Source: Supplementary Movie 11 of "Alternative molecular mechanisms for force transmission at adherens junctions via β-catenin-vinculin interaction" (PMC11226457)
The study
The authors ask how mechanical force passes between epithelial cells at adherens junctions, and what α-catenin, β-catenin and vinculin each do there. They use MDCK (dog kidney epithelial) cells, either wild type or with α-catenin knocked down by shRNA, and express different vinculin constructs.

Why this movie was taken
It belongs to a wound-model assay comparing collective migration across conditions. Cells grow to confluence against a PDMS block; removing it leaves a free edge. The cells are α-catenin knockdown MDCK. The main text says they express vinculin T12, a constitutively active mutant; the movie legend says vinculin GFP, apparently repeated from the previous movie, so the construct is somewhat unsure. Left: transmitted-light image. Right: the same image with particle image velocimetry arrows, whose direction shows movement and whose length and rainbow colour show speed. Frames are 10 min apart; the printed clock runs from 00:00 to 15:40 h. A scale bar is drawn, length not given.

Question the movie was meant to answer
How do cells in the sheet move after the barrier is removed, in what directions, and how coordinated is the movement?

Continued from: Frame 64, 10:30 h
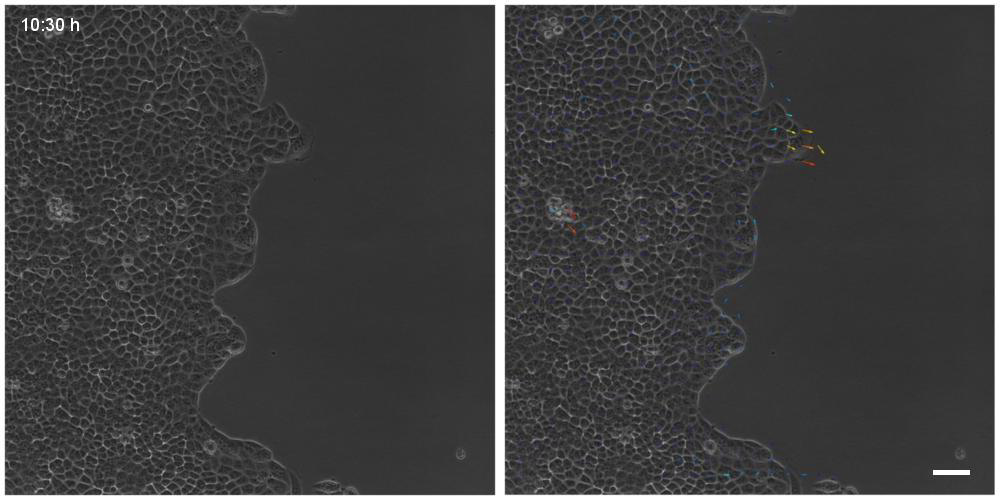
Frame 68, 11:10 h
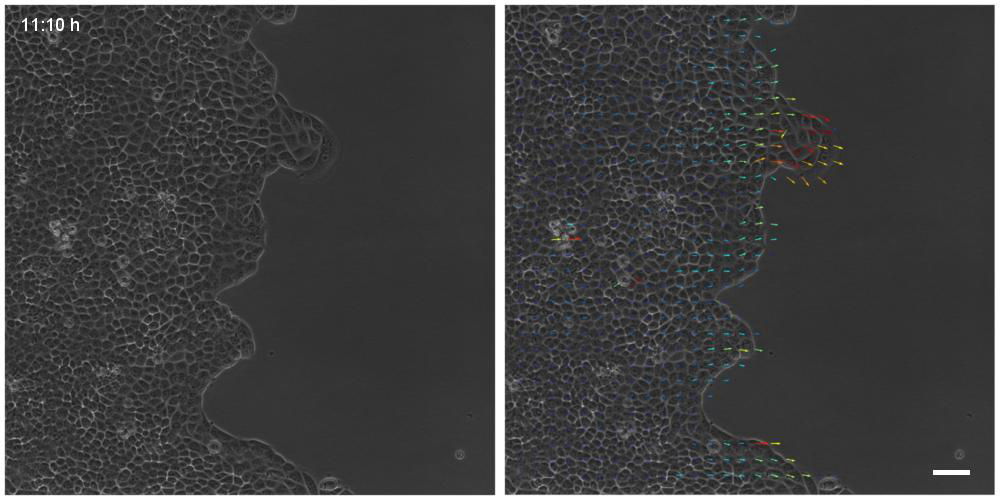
The finger is accelerating behind its leader, and the rest of the border follows more slowly. In these 40 minutes the tip advances nearly twice as fast as in the previous hour, and cells just behind it speed up almost as much, while the deep interior does not. Nearly all border groups move outward, fastest at the margin and slower inside. This gradient fits edge traction pulling followers through contacts, though local crawling could add to it. The sheet-wide swell at 11:10 is exaggerated by an image jump.

The same flat cell still holds the tip, and its lamellipodium-like skirt now wraps a broad front. Cells behind it have lengthened and spread, as if stretched. The middle bulge and the group below it also advanced; the recess barely did.

At the lowest fan, border cells reached a small colony that had sat on the bare substrate since the start, touching it by about 10:50–11:00. The two margins now press together, so the fan's further reach partly reflects fusion rather than migration.

The interior clump of rounded cells slid more than a cell width along the slowly moving sheet, so it is probably loosely attached or extruded. The knockdown sheet remains continuous.

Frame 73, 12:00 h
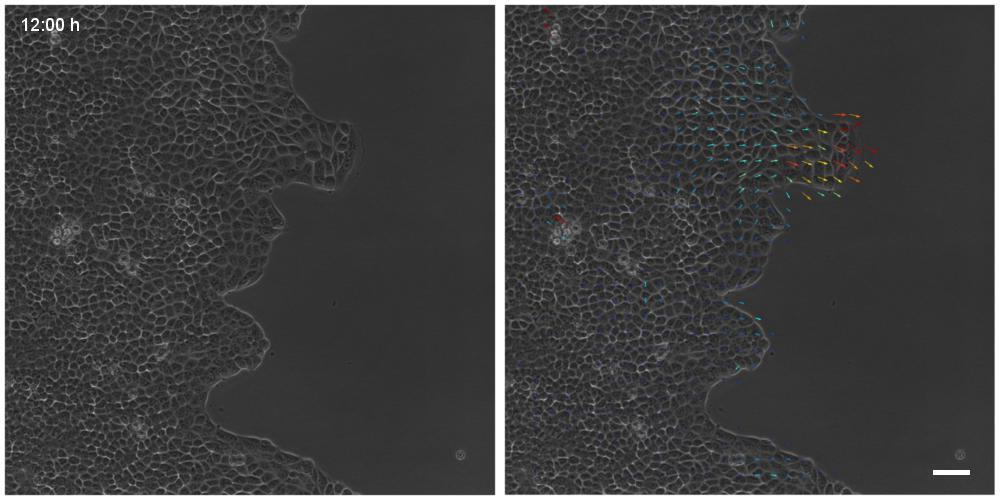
The finger keeps advancing with a wide, deep stream of followers. Its speed gradient is steep and steady: the front moves a few interior cell widths per hour, cells eight or so widths back at about half that, and the deepest rows at about a tenth. The flow does not shrink to the finger and spread again; the apparent alternation between frames follows jumps of the whole image. The lasting gradient is better support for traction passed back through contacts than any pulse, though rows could also crawl independently.

The tip did pause. Around 11:30–11:50 a cell touching the leader rounded up and two small cells replaced it, probably a division; meanwhile the leader's skirt narrowed and its edge stopped gaining ground. By 12:00 the skirt had broadened and the front moved on, with the same leader and several cells abreast. Cells behind it look larger and more elongated than those deep inside, consistent with stretching or relief of crowding.

The lowest fan has merged with the small colony it met. Just below the finger, the middle bulge grew a small point; a cell that rounded on its lower flank had flattened by 11:50, perhaps after dividing. The recess barely moved. No gaps opened.

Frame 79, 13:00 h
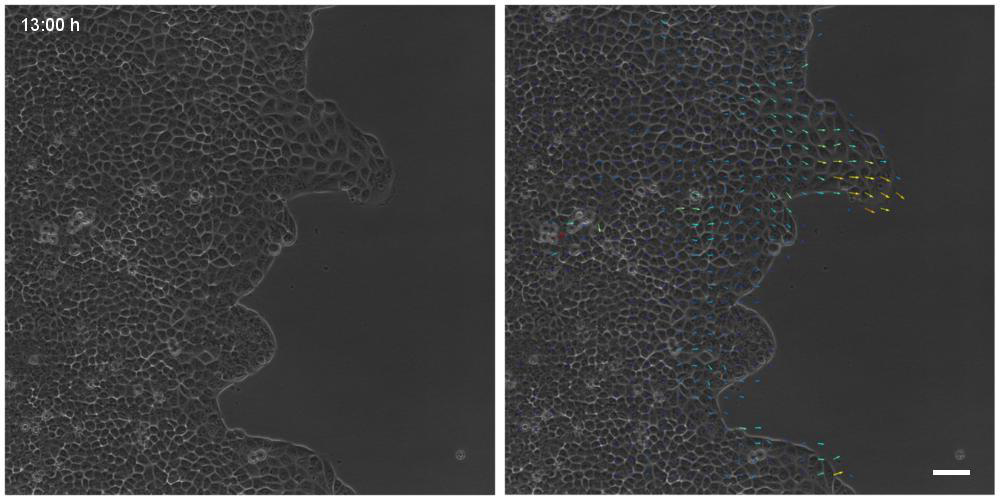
The sheet is now widening and bending its finger as well as lengthening it. The tip gains ground as fast as at any time so far, and its whole column of followers moves with it; the outward flow of deeper rows is slow but unbroken. The finger's course turns obliquely toward its lower side, led by the same flat cell, whose skirt has shifted that way. Because the leader's protrusion and the followers' turn agree, the leader may be steering, although the followers could equally be pushing from behind. Its upper flank fans out into large, spread cells. The underside remains a taut-looking arc, perhaps under actin tension.

Above, the finger that had entered from outside the field met the uppermost border by about 12:40, closing the notch between them. The two margins joined into one smooth edge, so knockdown cells can apparently re-form contacts as well as keep them.

The middle bulge's point blunted as border cells there rounded up, probably for mitosis, and the group below became a smooth dome. The recess advanced slightly. The interior rounded clump split while nearby packing stayed intact, supporting loose attachment. The knockdown sheet still shows no gaps.

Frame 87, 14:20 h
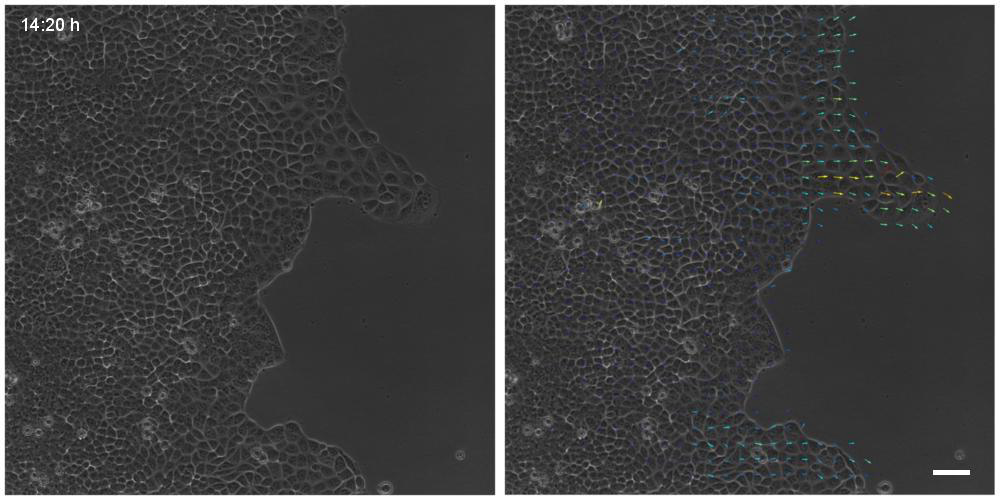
The sheet is now bringing its lagging border forward, so the finger is becoming the tip of a broad wedge. The uppermost border gains almost as much ground as the finger, and together they form one long slope with no notch between them. Flow is continuous: the fronts advance throughout, cells many rows behind follow more slowly, and the deepest rows barely move. The weak moments at 13:10 and 13:50 and the surge at 13:40 match jumps of the whole image. Front speed is several times that of the deep rows, so the front is thinning and stretching the tissue behind it; finger cells are correspondingly large.

The long-stalled recess also advanced clearly, so it was delayed rather than pinned. The dome above it flattened into a straight front ending in a point, consistent with tension along the edge. The middle bulge still carries a rounded border cell and has become blunt.

The finger's tip has narrowed around its flat leader, recognisable by its nucleus and wide skirt as the cell that has held this place for more than five hours. Stable leadership here contrasts with the middle bulge, whose points were repeatedly lost. The sheet is gap-free, with the fastest coordination in this upper region.

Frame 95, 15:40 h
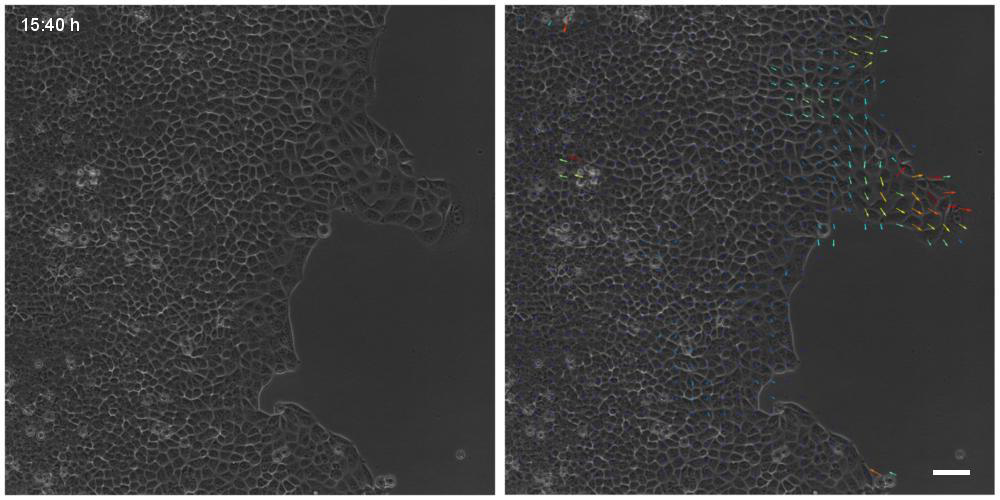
The sheet ends the movie still migrating, with its finger fed by cells that turn into it from behind the upper border. Over this interval the uppermost border and the finger move outward together at similar speed, the finger bending obliquely toward its lower side; the middle and lowest groups follow, and the deep interior is nearly still. No general weakening occurs at 15:00; the whole image jumped back slightly then. The flat cell at the tip keeps its place and its broad, lamellipodium-like skirt, probably supplying traction.

Within the finger, just behind the leader, cells round up around 14:30–14:50 and small paired cells follow, so division continues there without breaking the finger or displacing the leader.

The middle groups filled the indentation between them into a smoother edge, showing that lagging cells catch up. Below them, the recess narrowed into a rounded pocket as cells advanced beside it, perhaps under edge tension.

Overall, these α-catenin knockdown cells advance without visible gaps, in a flow that falls steadily from the front inward. Active vinculin may help transmit force, but residual α-catenin, other adhesion links or local crawling could contribute; this movie alone cannot separate them.

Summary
A confluent kidney epithelium faced open substrate after the PDMS block was removed. Normally, edge cells crawl using lamellipodia and pull followers through E-cadherin, β-catenin, α-catenin and actin. These cells have reduced α-catenin and probably carry active vinculin.

For about two hours the interior drifted slowly outward, with short local bursts, while the border crept. By 02:40 border cells were protruding, and until about 07:30 several groups advanced at similar rates, their pointed fronts often lost as border cells rounded up. From 06:20 to 08:30 a stream of cells ran along the border into the upper bulge, which then became a finger. One flat cell with a wide lamellipodium-like skirt held its tip from about 08:50 to the end. Speed fell smoothly from this front, to about a tenth in the deepest rows. The finger advanced about three times as far as the recess. Groups met and fused: the lowest fan with a small colony (about 11:00) and two upper groups (about 12:40). I saw no gaps open.

The sheet-wide pulses suggested by the arrows are mostly jumps of the whole image: a fixed cell on the substrate moves in step with them.

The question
Direction: the flow is biased outward from the start, loosely at first (00:00), with streams along the border (06:20–08:30) and oblique turns into the finger (15:40). Inward turns are brief and local (02:40). Coordination: it is continuous rather than pulsed, and its reach grows. Velocity similarity between cells falls to about 0.3 within two to three cell widths in the first four hours, but only at about seven or eight in the last three, partly because of the front-to-interior gradient. Vectors near rounded cells are unreliable.

The companion movies help with cause. Wild-type cells also form smooth-sided fingers and stay attached. Knockdown cells labelled vinculin GFP shed single cells and ragged chains from their border between about 03:00 and 10:00. In the last five hours or so, velocity similarity about three cell widths apart is 0.54–0.61 here, 0.53–0.65 in wild type and 0.36–0.49 in those knockdown cells. So this sheet behaves more like wild type, as expected if active vinculin restores the link, perhaps by binding β-catenin, a contact the paper's simulations model. With one movie each, this is suggestive.

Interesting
1. The interior cells become smaller and more tightly packed, by roughly a third in area, while finger cells enlarge (compare 00:00 with 15:40). Proliferation may outpace outward transport, crowding and slowing the interior. I am fairly sure of the contrast, not its cause. Segmenting and tracking nuclei, with and without division blocked, would test this.

2. Pointed fronts were lost as border cells rounded up, around 03:30 and 06:00, whereas the finger's leader never rounded and kept its place for nearly seven hours, pausing at 11:20–11:40 when its neighbour rounded. Mitotic rounding may reset leadership by withdrawing traction. The timing is suggestive, but mitosis is unconfirmed. A histone marker with traction force microscopy would show whether division precedes collapse; blocking mitotic entry should prolong leadership.

3. Smooth arcs persist between advancing groups, yet the recess eventually moves. A contractile actin cable may restrain it until neighbours or local crawling overcome the tension; weak traction could look the same. I am moderately unsure. Imaging actin and myosin, then laser-cutting the rim, would test it: recoil would reveal tension, and faster advance would support restraint.

